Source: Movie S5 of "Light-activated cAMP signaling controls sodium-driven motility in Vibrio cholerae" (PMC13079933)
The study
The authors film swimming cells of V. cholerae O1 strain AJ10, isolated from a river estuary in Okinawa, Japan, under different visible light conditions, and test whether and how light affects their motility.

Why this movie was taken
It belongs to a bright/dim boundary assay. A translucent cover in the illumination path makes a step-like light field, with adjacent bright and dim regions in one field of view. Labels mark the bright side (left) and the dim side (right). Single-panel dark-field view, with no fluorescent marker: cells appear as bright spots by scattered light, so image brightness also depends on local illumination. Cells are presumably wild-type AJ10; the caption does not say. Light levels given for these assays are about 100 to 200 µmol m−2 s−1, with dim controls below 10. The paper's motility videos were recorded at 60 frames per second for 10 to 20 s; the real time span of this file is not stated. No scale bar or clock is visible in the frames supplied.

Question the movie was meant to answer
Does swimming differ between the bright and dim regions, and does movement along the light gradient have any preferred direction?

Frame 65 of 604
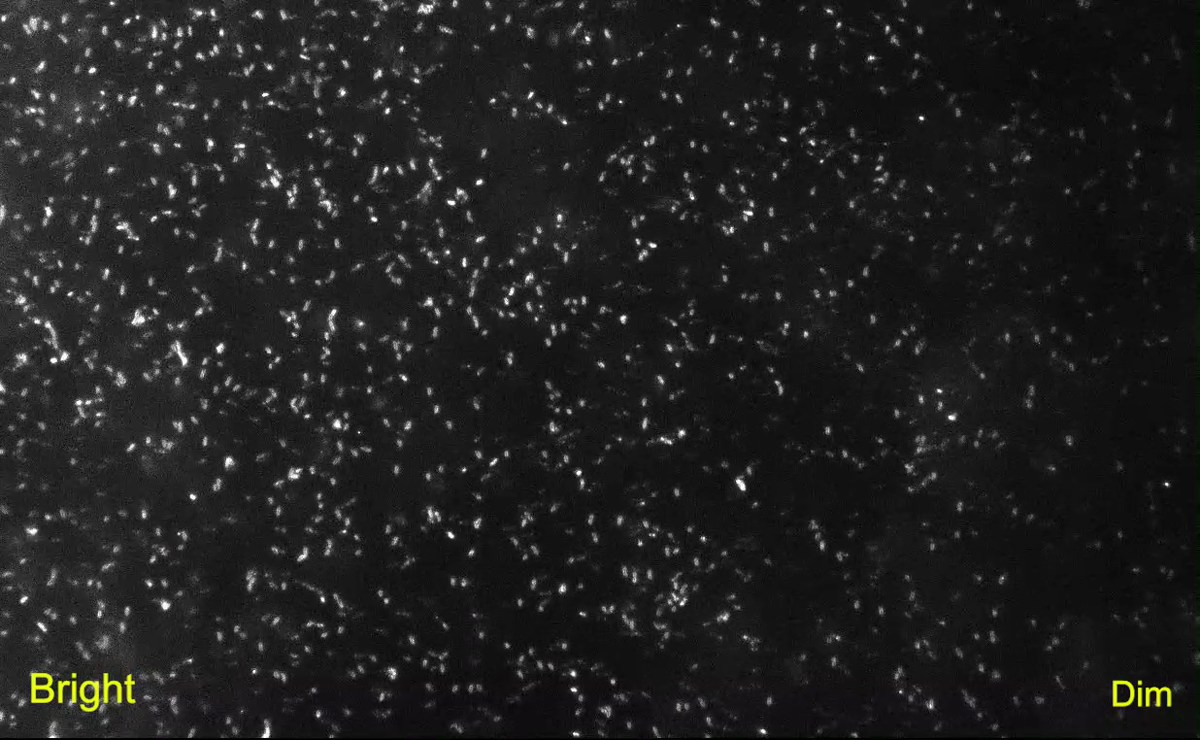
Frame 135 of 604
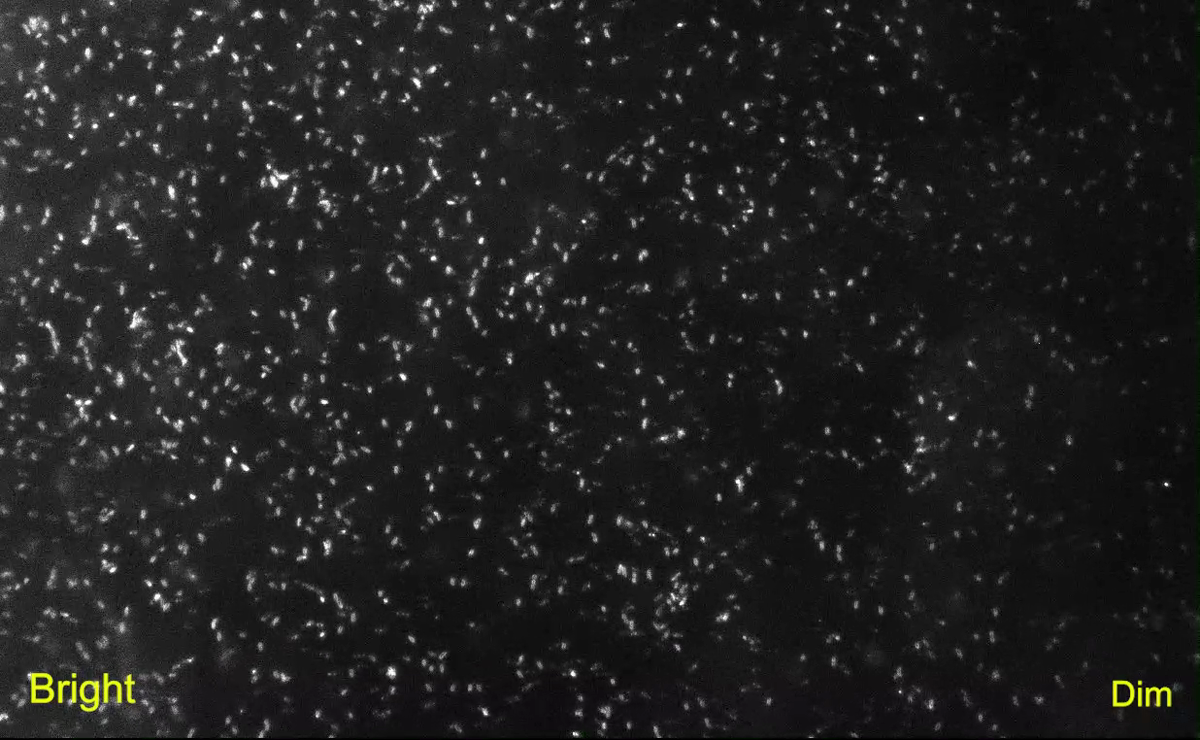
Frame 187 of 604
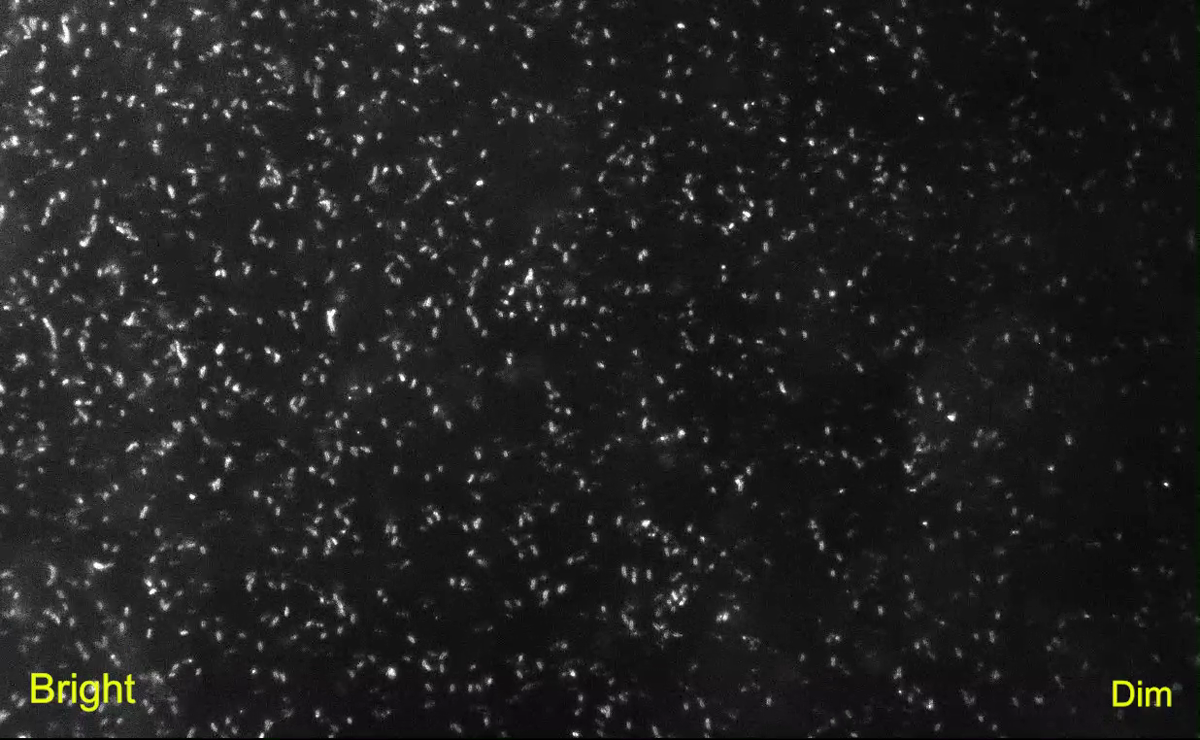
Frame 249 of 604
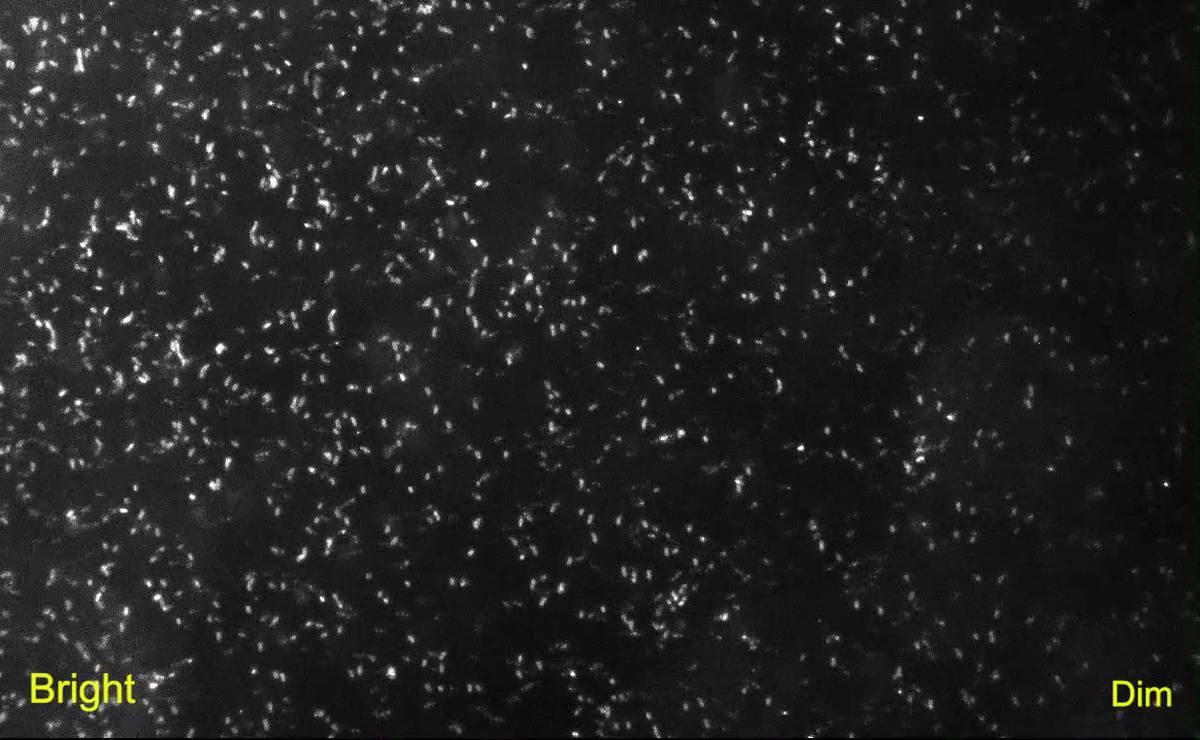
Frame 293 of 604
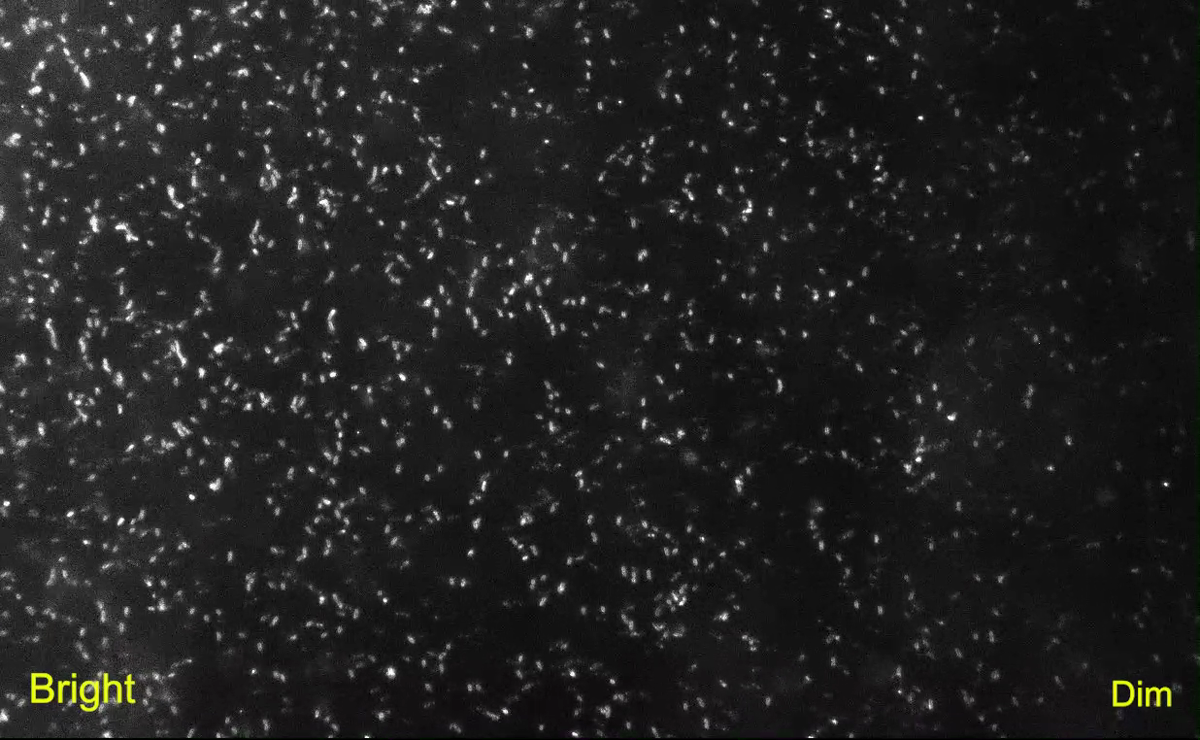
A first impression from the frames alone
A steep swimmer gradient persists although swimmers cross freely and nearly equally both ways. The notes find 1,033 of 2,020 paths ending nearer the dim side, and 15 to 20 crossings each way mid-field, while swimmer numbers stay very unequal for the whole film. Established knowledge: equally fast, randomly turning swimmers should spread and flatten such a difference unless something maintains it. Inference: cells may stop or leave the focal layer in dim light and start or enter it in bright light, turning behaviour may differ between sides, or the gradient may simply relax more slowly than ten seconds. A source-and-sink picture predicts a net flow toward dim, and the crossing counts may be too few to show it. Held cells arriving and leaving in near balance gives no obvious sink at the glass.

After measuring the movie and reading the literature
Steep swimmer gradient, near-balanced crossings, mostly ordinary explanation
In one ten-second film of cholera bacteria lit more brightly on one side, swimming cells are about twelve times commoner on the bright side throughout and cross almost equally both ways (993 of 1,918 paths end nearer the dim side), but ordinary spreading by cells that often reverse can give nearly the same numbers, so nothing is shown to hold the difference in place.

First, what is missing. Whether light or anything else maintains this gradient cannot be tested here: there is one ten-second film, no second step-gradient film, no uniform-light film of the same field and no depth information. The strongest flux test also came out partly against the idea.

What is seen is solid. Swimming cells fall about twelve-fold from the bright edge to x~950, while cells held on the glass stay nearly even to x=1000. The gradient shows no measurable change in ten seconds. Crossings are nearly balanced: 993 of 1,918 paths end nearer the dim side, and passages at x=400, 500 and 600 are 56/55, 36/36 and 25/25. Saturation, threshold and focus do not explain it, and two of two usable uniform-light films have no such gradient.

The inference that something must maintain the gradient is weaker. A freely spreading profile of this shape barely relaxes in ten seconds, so persistence proves nothing. Flow is the better test. Paths show no dimward bias at their start (48.9 +/- 1.3%), a modest one sorted by end (55.3%), and drift dimward at 4.7 +/- 1.5 px/s. I rendered artificial movies and passed them through the same detection and linking. Freely spreading tumblers matched to the mid-field persistence give 54.9%, 62.5% and 17.0 px/s, far more leak than the film. Freely spreading cells that reverse give 50.5%, 55.6% and 7.2 +/- 1.7 px/s, close to the film. Rapid local renewal gives 50.5%, 56.4% and 7.8 +/- 1.9, no better. Reversing cells lose direction faster than the real mid-field swimmers, so a shortfall of leak beyond x~300 remains possible. Against it, defocused cells appear to shift dimward more than in-focus ones, though without error bars.

Stops and starts on the glass are rare and balanced, so the reader is right that the glass is no obvious sink. Steering toward light would have to be about 20 times stronger, relative to speed, than the paper's value. A non-light origin such as oxygen is open, since held-cell brightness is nearly flat where swimmers decline.

The paper already reports the brightward rise in motile fraction and offers that, plus a weak bias, as the reason. This movie's gradient is much steeper than the plotted 0.24 to 0.35, and its net flow is balanced or dimward. Earlier E. coli work describes light-dependent motile fractions. The result is a confirmed observation with a mostly ordinary explanation.

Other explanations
(1) Local, rapid renewal of swimmers, i.e. the reader's source-and-sink idea (about 20%). FOR: rendered renewal simulation gives start 50.5%, end 56.4%, vx 7.8 +/- 1.9. AGAINST: it does no better than free run-reverse spreading; stops and starts on glass are rare and balanced (new held cell at 2-12% of path ends, vanishing at 6-10%), so renewal would have to be in mid-water, unseen; light-on in S6 raises movers only from about 29 to 41, not 12-fold.
(2) Brightward steering cancels part of the leak (about 20%). FOR: a particle-level bias of 10-15 px/s gives start 49-51%, end 56-58%; the paper claims a weak brightward component. AGAINST: it must be 8-10% of speed, about 20 times the paper's 0.29 um/s relative to 60-79 um/s; net drift here is dimward.
(3) Gradient of non-light origin (oxygen, loading, earlier gathering; about 15%, compatible with the main account). FOR: held-cell scatter is nearly flat to x~600-700 while swimmers fall 4-9 fold, though display mapping may hide the step; no uniform film of this field. AGAINST: flat uniform-light controls.
(4) Detection or focus artefact (<5%): checks.
(5) Background flow toward bright: no sign. Slow tracked objects move +0.53 +/- 0.33 px/s (n=242), but many are attached. Defocused cells shift DIMWARD, 2.9, 1.0 and 0.8 px in 0.17 s (about 17, 6, 5 px/s), with no error bars and erratic longer-lag values; taken at face value, this suggests more leak above the focal layer and speaks against a flux deficit.

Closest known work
Nearest opened: PMC13079933 (source; passages, figures and SI): same assay, reports the brightward rise in motile fraction and a weak bias. Left as new: only the size of the gradient in this movie and the comparison of its flux with spreading.
PMC6534614 (passages opened): light-powered E. coli in a stepped light field; density x speed constant; more non-motile cells at very low light, giving spatially varying non-motile density. Differs: engineered smooth swimmers, 30-min steady state.
PMC6092124 (passages opened): projected light patterns; density falls with speed, blurred by slow speed memory. Differs: here enrichment is on the bright side.
PMC5823856 (search result only): light-painted E. coli.
PMC5199022 (opening only): Euglena flux in a light gradient.

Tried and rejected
Rejected: saturation, threshold, focus tilt and drift as cause of the gradient; ten-second persistence as evidence of maintenance (a bounded 1800-px box does flatten); stopping on the glass as main sink; broken paths as cause of isotropic starts (49.2/54.9% before, 48.9/55.3% after rejoining). Withdrawn: my first claim that the leak is about a third of the free-spreading value, because run-reverse spreading passed through the same tracker gives nearly the film's numbers. Tumbling with 0.3 s persistence gives start 51.8%, end 58.6%, vx 8.0 +/- 1.8, a little above the film. First rendered runs were too small (about 400 paths) and were repeated larger. Light-off counts in S1 and S6 discarded. Memory error in a check.

